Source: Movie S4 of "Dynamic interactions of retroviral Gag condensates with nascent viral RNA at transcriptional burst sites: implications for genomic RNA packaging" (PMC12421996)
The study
The authors use live confocal imaging to study where the retroviral Gag protein meets unspliced viral RNA (USvRNA), the RNA that can be packaged as the viral genome.

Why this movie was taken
It is one of several live recordings of Gag and USvRNA in the nucleus. The cell is a quail fibroblast (QT6 line) carrying a doxycycline-inducible RSV provirus with 24 MS2 stem-loops, about 16 h after induction. Green is a YFP-tagged MS2 coat protein that binds the stem-loops in USvRNA; unbound coat protein also gives background. The brightest nuclear USvRNA spots are taken as transcriptional bursts. Red is Gag-SNAPTag labelled with JF549 dye. No nuclear stain is evident in the frames supplied. Single panel, about 1 frame per second; printed clock 4:55 to 7:41 (min:s). Scale bar 1 µm. Software overlays: green circles mark tracked USvRNA spots, red circles tracked Gag spots; the yellow track is Gag 1 and the white track is Gag 2.

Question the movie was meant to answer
How do the tracked Gag foci move and change in brightness over time relative to the USvRNA spots?

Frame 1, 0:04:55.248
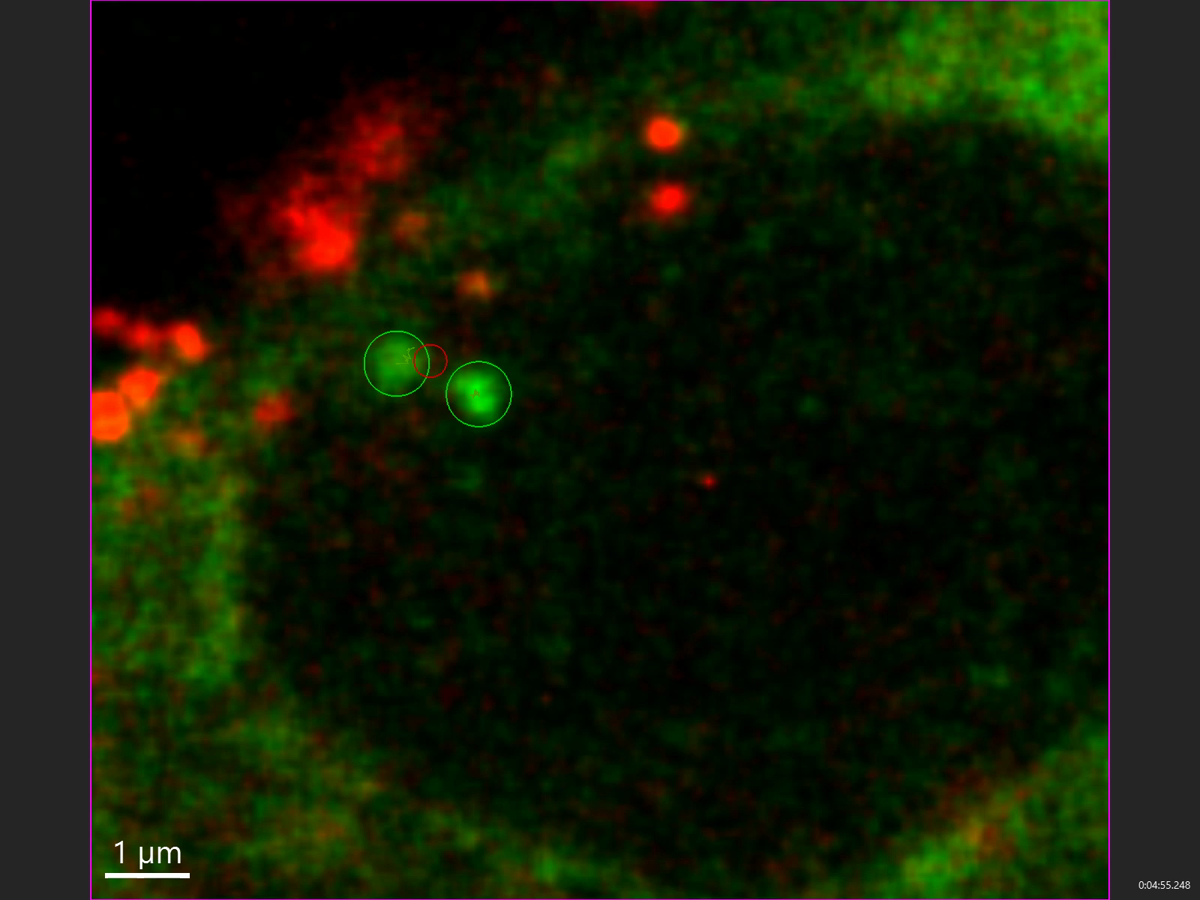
This quail fibroblast is transcribing an induced RSV provirus and translating some of its unspliced RNA into Gag, the structural protein that selects that same RNA as genome. From other work, RSV Gag passes through the nucleus, using import signals in its matrix and nucleocapsid domains and CRM1-dependent export, and nucleocapsid binds the RNA packaging signal. The experiment asks whether Gag meets USvRNA at or near its site of synthesis, and whether that contact is stable or brief.

The nucleus is probably the large interior low in coat protein, ringed by brighter cytoplasm, though without a nuclear stain its edge is inferred. Near that edge, two USvRNA foci sit about 1 µm apart. The inner one is brighter and more compact, so it probably holds more nascent RNA and is the better burst candidate; the outer one is dimmer and more diffuse, with fewer RNAs or lying partly out of focus.

Gag is most abundant at the cell margin, consistent with assembly at the plasma membrane, with a few foci near the nuclear edge and one faint punctum deep inside. The tracked Gag position touches the rim of the dimmer RNA focus, but Gag there is barely above background, so no stable Gag–RNA complex is evident yet.

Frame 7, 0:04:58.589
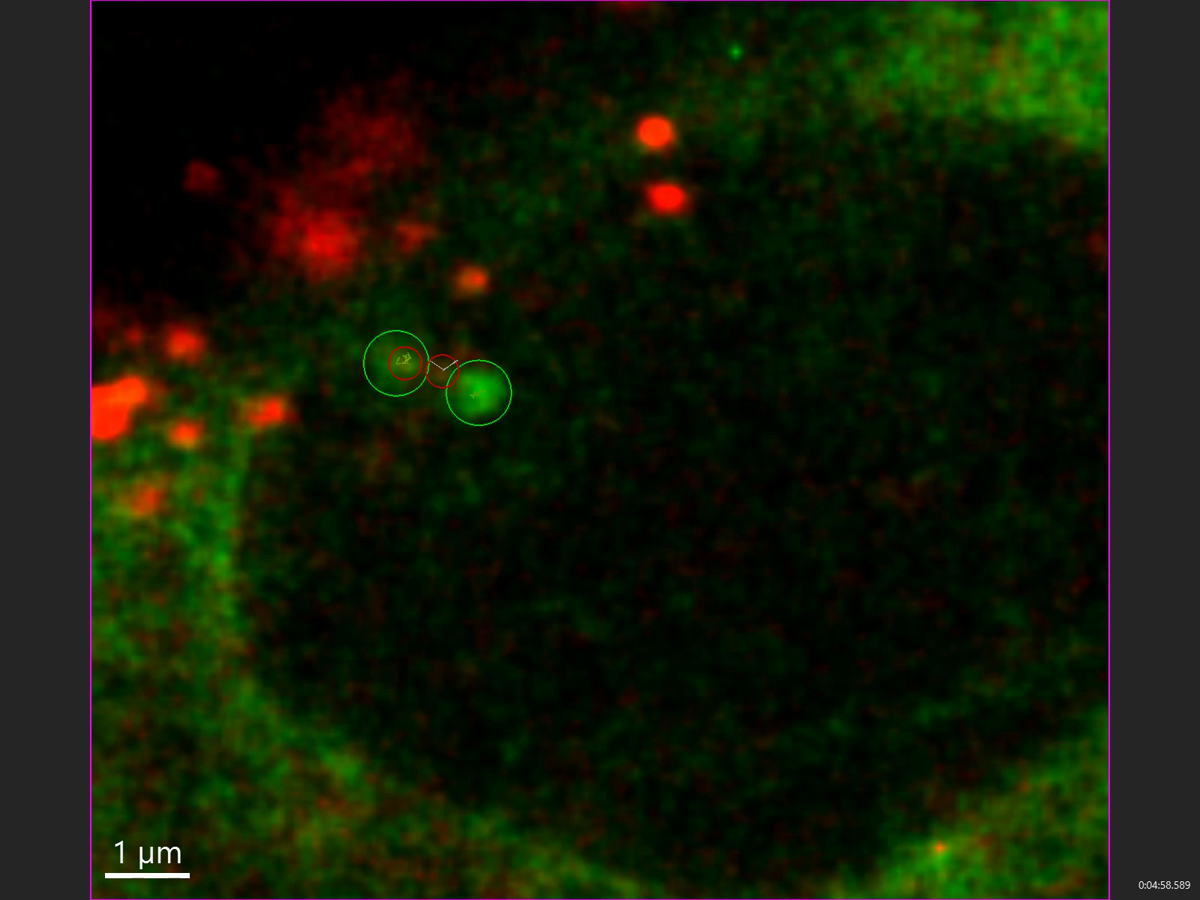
Two weak Gag foci now share the neighbourhood of the USvRNA foci and behave differently. Gag 1, undetected in the previous frame, lies inside the outer RNA focus and barely shifts over three seconds, which suggests that it is tethered to the RNA or held in the same chromatin pocket. Gag 2, the focus earlier at that RNA's rim, wanders within about 0.3 µm in the gap and now touches the edge of the inner focus. This back-and-forth fits confined diffusion with brief contacts better than directed transport, though some of the motion may be localisation error because Gag is so faint.

The RNA foci stay in place, as expected for RNA anchored at transcription sites. Both are dimmer, but a cluster of marginal Gag fades as well while some Gag foci sharpen, so a small focus shift could explain this as well as RNA release. The deep Gag punctum did not persist, so it was either a fast-moving particle or noise.

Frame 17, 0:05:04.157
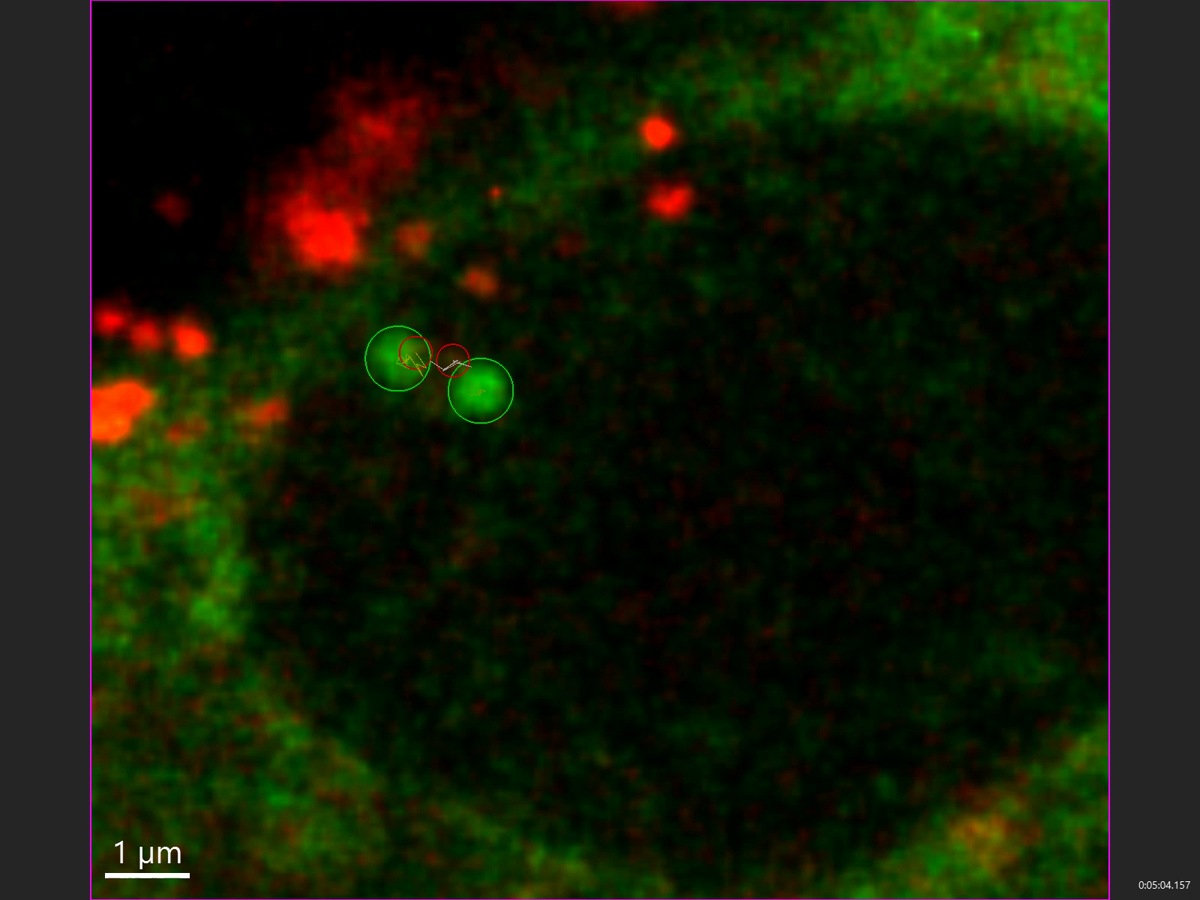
Both tracked Gag foci are sampling the space around the USvRNA foci and have not settled onto either one. Gag 1 leaves the inside of the outer RNA focus, reaches its gap-facing rim about 0.4 µm from the RNA centre within roughly a second, then returns partway. That weakens my earlier suggestion of tight tethering. A loose or dynamic association fits better, or confinement in a shared chromatin pocket. Gag 2 stays beside the inner RNA, overlaps its edge most closely about a second before the end, then backs off toward the gap. These reversals still look like constrained diffusion, and with Gag so faint, localisation error must account for part of them.

Both RNA foci now look brighter, most clearly the outer one, while holding their places. New transcripts could do this, but some marginal Gag brightens too while other Gag foci fade, so a focus change is equally plausible. The earlier dimming therefore should not be read as lasting RNA release, and neither tracked Gag focus gains signal clearly alongside the RNA.

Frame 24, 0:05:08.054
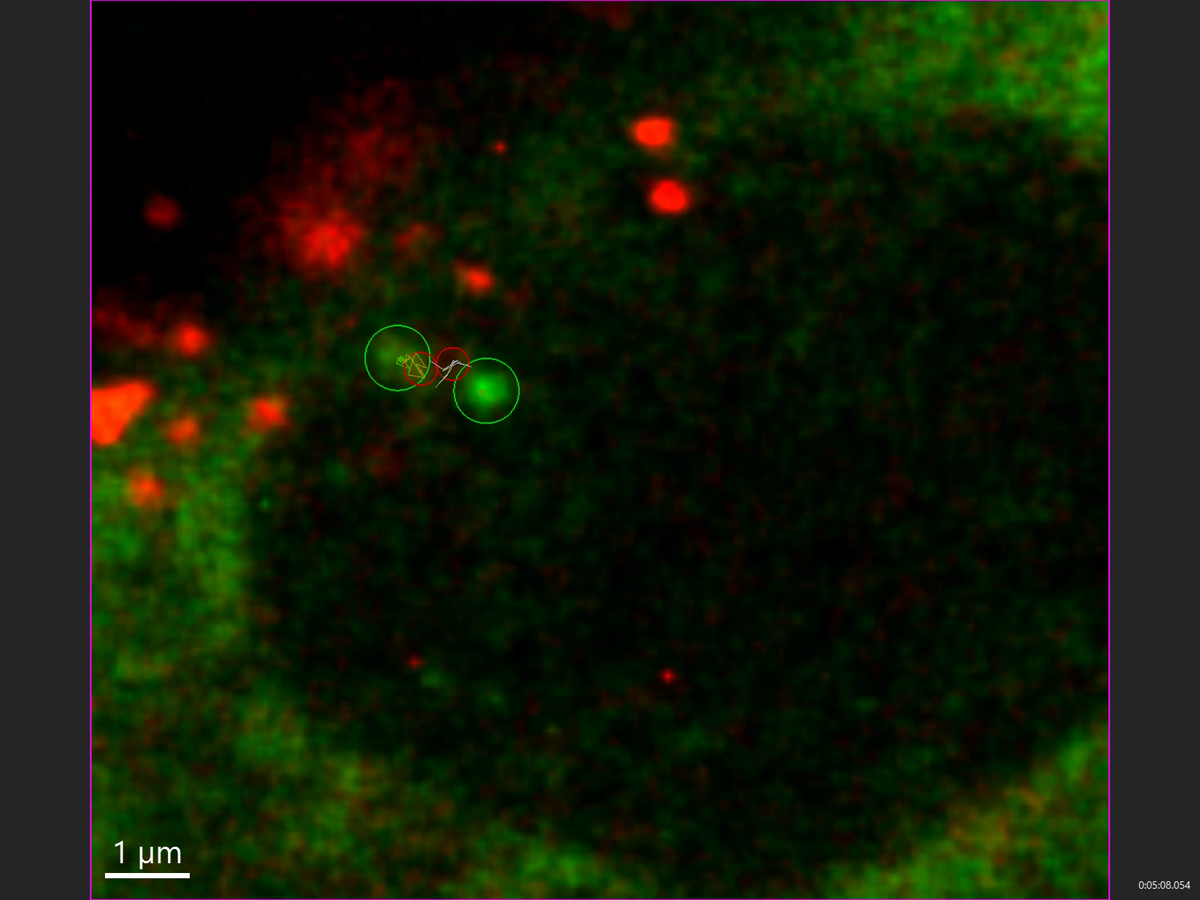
Both USvRNA foci lose signal over these four seconds, the outer one by about a third and the inner one by about a quarter, although the inner one keeps a bright, compact core and remains the better burst candidate. Transcript release from two sites at once is possible. However, the marginal Gag cluster also dims by about a third while other Gag foci sharpen, so a slight focus shift is the simpler explanation. Bleaching alone would not sharpen any focus.

Gag 1 begins inside the outer RNA focus, then moves to its gap-facing edge and stays near there, about 0.3 µm from the RNA centre. Gag 2 swings away from the inner RNA to roughly 0.6 µm, then returns within about a second to near its edge. Leaving and returning fits repeated transient encounters in a confined space rather than stable capture. Neither Gag focus clearly brightens, so the frames show no sign of Gag accumulating on either RNA.

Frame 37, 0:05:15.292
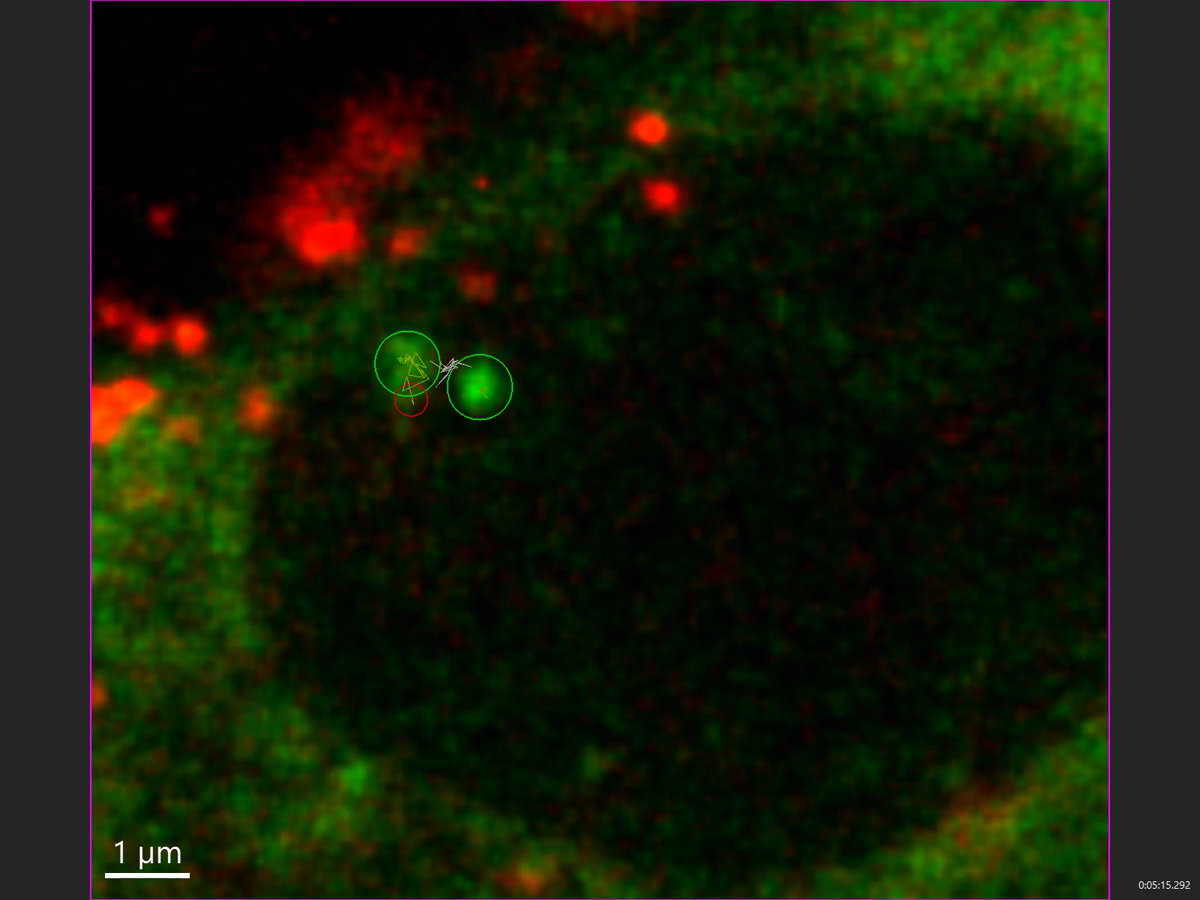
Gag 1 changes its position around the outer USvRNA focus instead of docking on it. It starts at the gap-facing rim, comes back over the RNA's edge, then moves out on a different side about 0.5 µm from the RNA centre and ends just outside, at roughly 0.4 µm. Approaching from several sides fits exploration of a confined space around the RNA better than one fixed tether. Gag 2 stays in the gap, mostly 0.4–0.5 µm from the inner RNA, and has no marker at the end. It may have left the focal plane, dispersed or dropped below detection, so this does not show that it dissociated.

The inner RNA stays bright and compact. The outer one partly recovers as the marginal Gag cluster also brightens, having faded with it earlier, which favours a depth change over transcript release. The two RNA foci lie slightly closer, probably through small chromatin motion or centring error on the dim one. Neither tracked Gag focus visibly gains signal.

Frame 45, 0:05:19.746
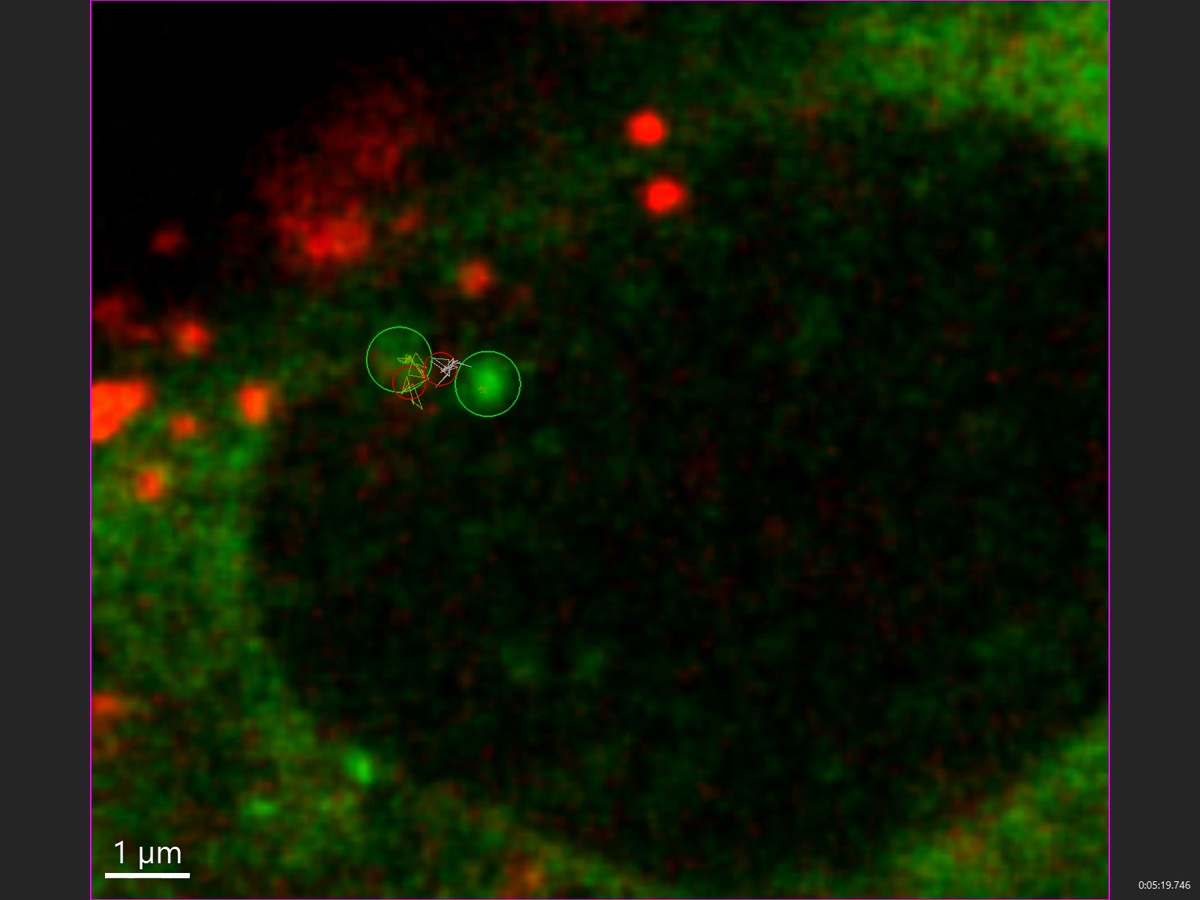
Gag 2 now contacts the outer USvRNA focus, so the two Gag foci are sampling one shared neighbourhood and each is not confined to its own RNA. Gag 2 reappears within about 2 s at the gap-facing edge of the outer RNA, roughly 0.25 µm from its centre. Its earlier loss was therefore probably a missed detection or an excursion in depth, assuming the tracker relinked the same particle. It then crosses toward the inner RNA, reaching about 0.4 µm from it, and ends midway between the two. Gag 1 moves out to nearly 0.6 µm, then returns to 0.3–0.4 µm and lingers there. This could be loose retention, but contact remains peripheral.

The outer RNA dims again as the marginal Gag cluster fades and some Gag foci nearer the nucleus sharpen, which favours a depth change. The inner RNA stays prominent. The RNA foci return to about 1.1 µm apart, so their earlier approach was a fluctuation. Neither tracked Gag focus clearly brightens on contact, giving no sign of accumulation.

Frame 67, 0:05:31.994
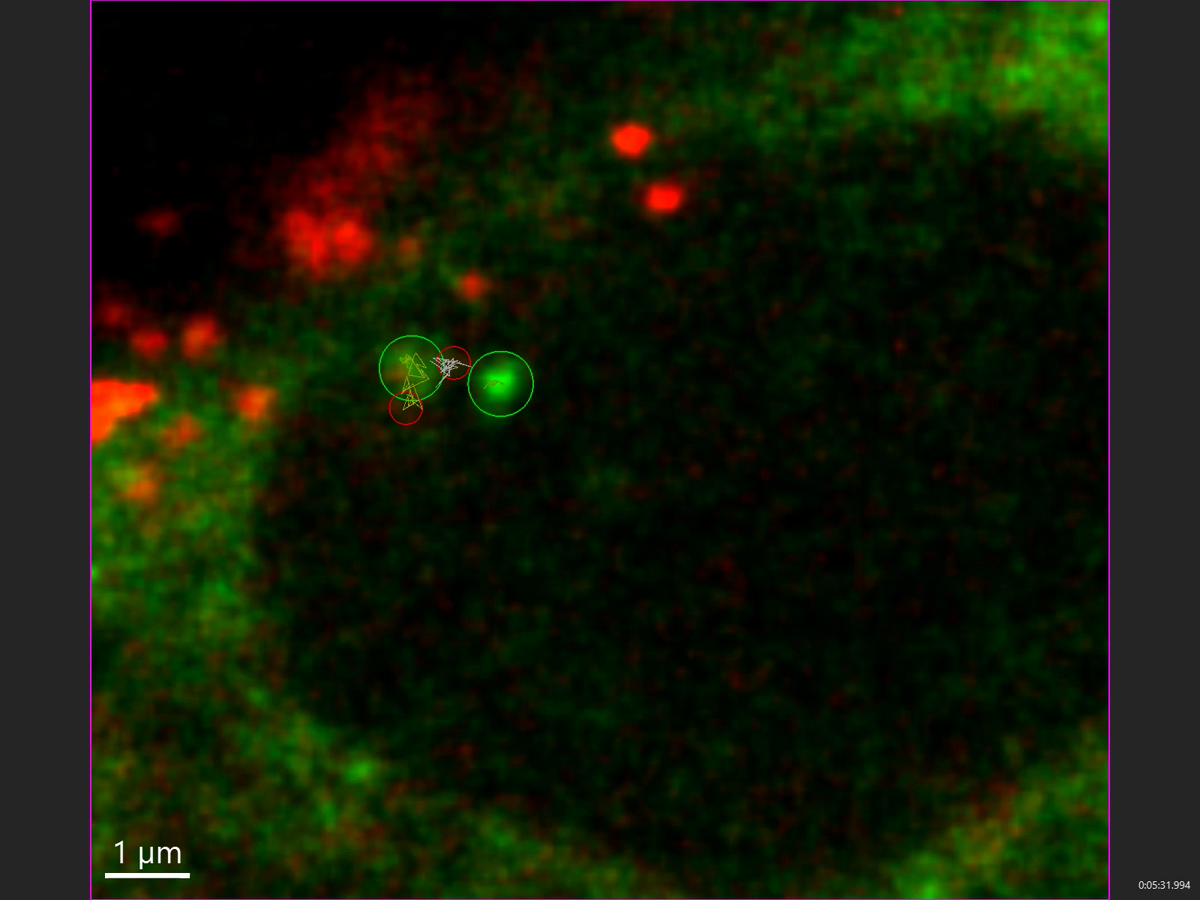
Gag is present over the outer USvRNA focus even while Gag 1 is tracked beside it. A second, untracked Gag focus lies on the cytoplasm-facing half of this RNA throughout these seconds, above nuclear noise. The stronger inner RNA shows no comparable signal, so this is not coat-protein signal leaking into the Gag channel. Gag 1 stays on one flank for roughly 10 s, mostly 0.4–0.55 µm from the RNA centre, so its distance alone understates how much Gag is at this RNA. Gag 2 keeps to the gap, about 0.6–0.75 µm from the inner RNA and closer to the outer one at 0.4–0.55 µm.

The inner RNA dips, rises to a brief peak about 3 s before the end while marginal Gag is dim, then falls back and finishes near its starting level. Focus alone explains that peak poorly, so a short gain or rearrangement of transcripts is possible, but no lasting build-up follows. Its elongation could come from two unresolved RNA clusters or local chromatin movement.

Both RNA foci shift about 0.15 µm inward, and Gag 2 shifts similarly, while several cytoplasmic Gag foci do not. Local nuclear or chromatin movement is therefore likelier than stage drift, and Gag 2 may share that moving environment.

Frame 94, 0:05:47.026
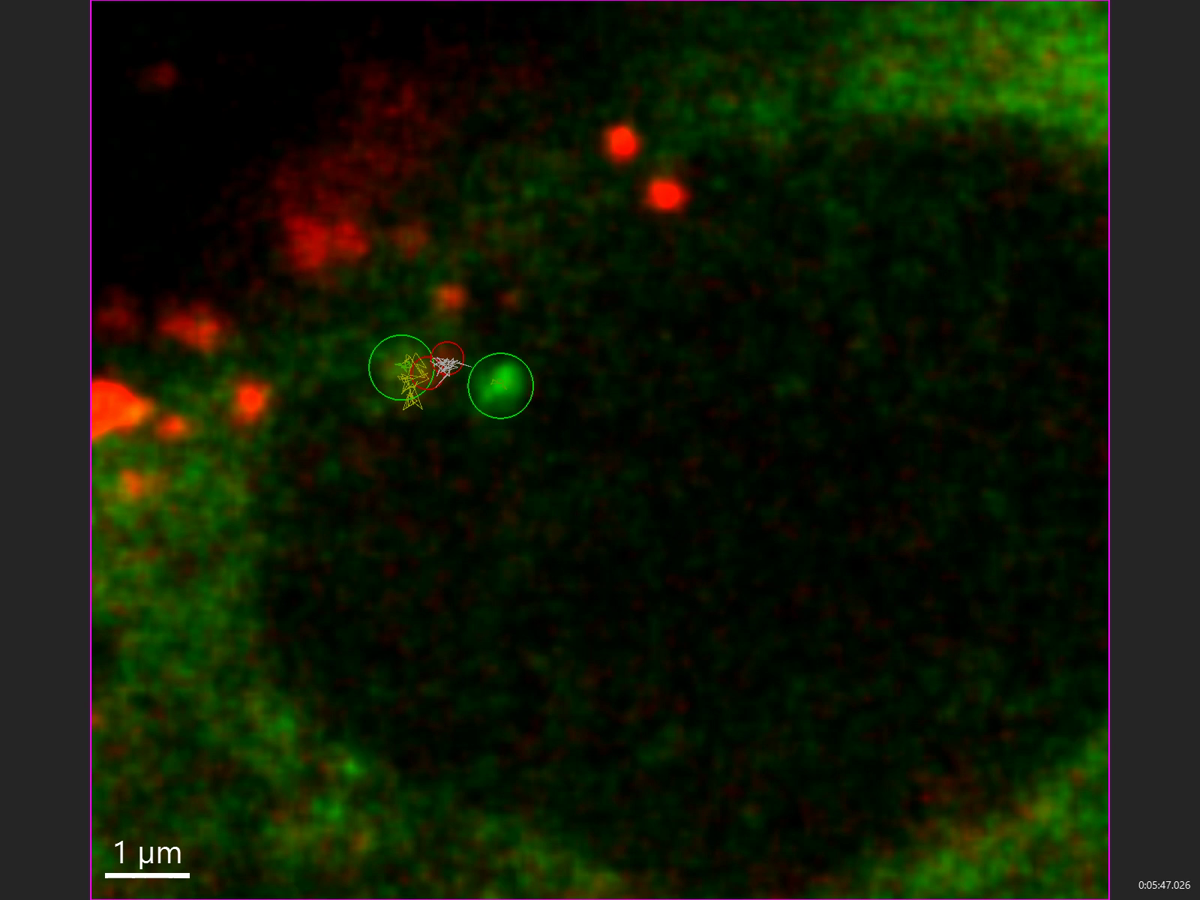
Gag 1 is now tracked over the outer USvRNA focus, probably because its marker joins Gag already there and not because new Gag arrives. From the flank the marker moves inward over about 6 s, then steps to 0.15 µm from the RNA centre, where the untracked Gag focus lay. It stays within about 0.25 µm for some 7 s. For one sampled moment both Gag foci are visible side by side inside the RNA. When the marker jumps toward the gap at the end, about 0.3 µm away, Gag signal remains over the RNA, so this jump need not mean that Gag left. Gag occupancy here is steadier than the track suggests, which fits retention for many seconds, through weak binding or confinement. Gag at the marker is somewhat brighter than before, but marginal Gag fades over the same interval, so depth could account for it.

Gag 2 stays in the gap, mostly 0.3–0.55 µm from the outer RNA, and does not reach the inner one. The two tracked Gag foci end within about 0.3 µm of each other but do not visibly merge.

The inner RNA remains strong, but its compact core broadens and its shape keeps changing. Several transcript clusters rearranging could explain this, as could local chromatin motion.

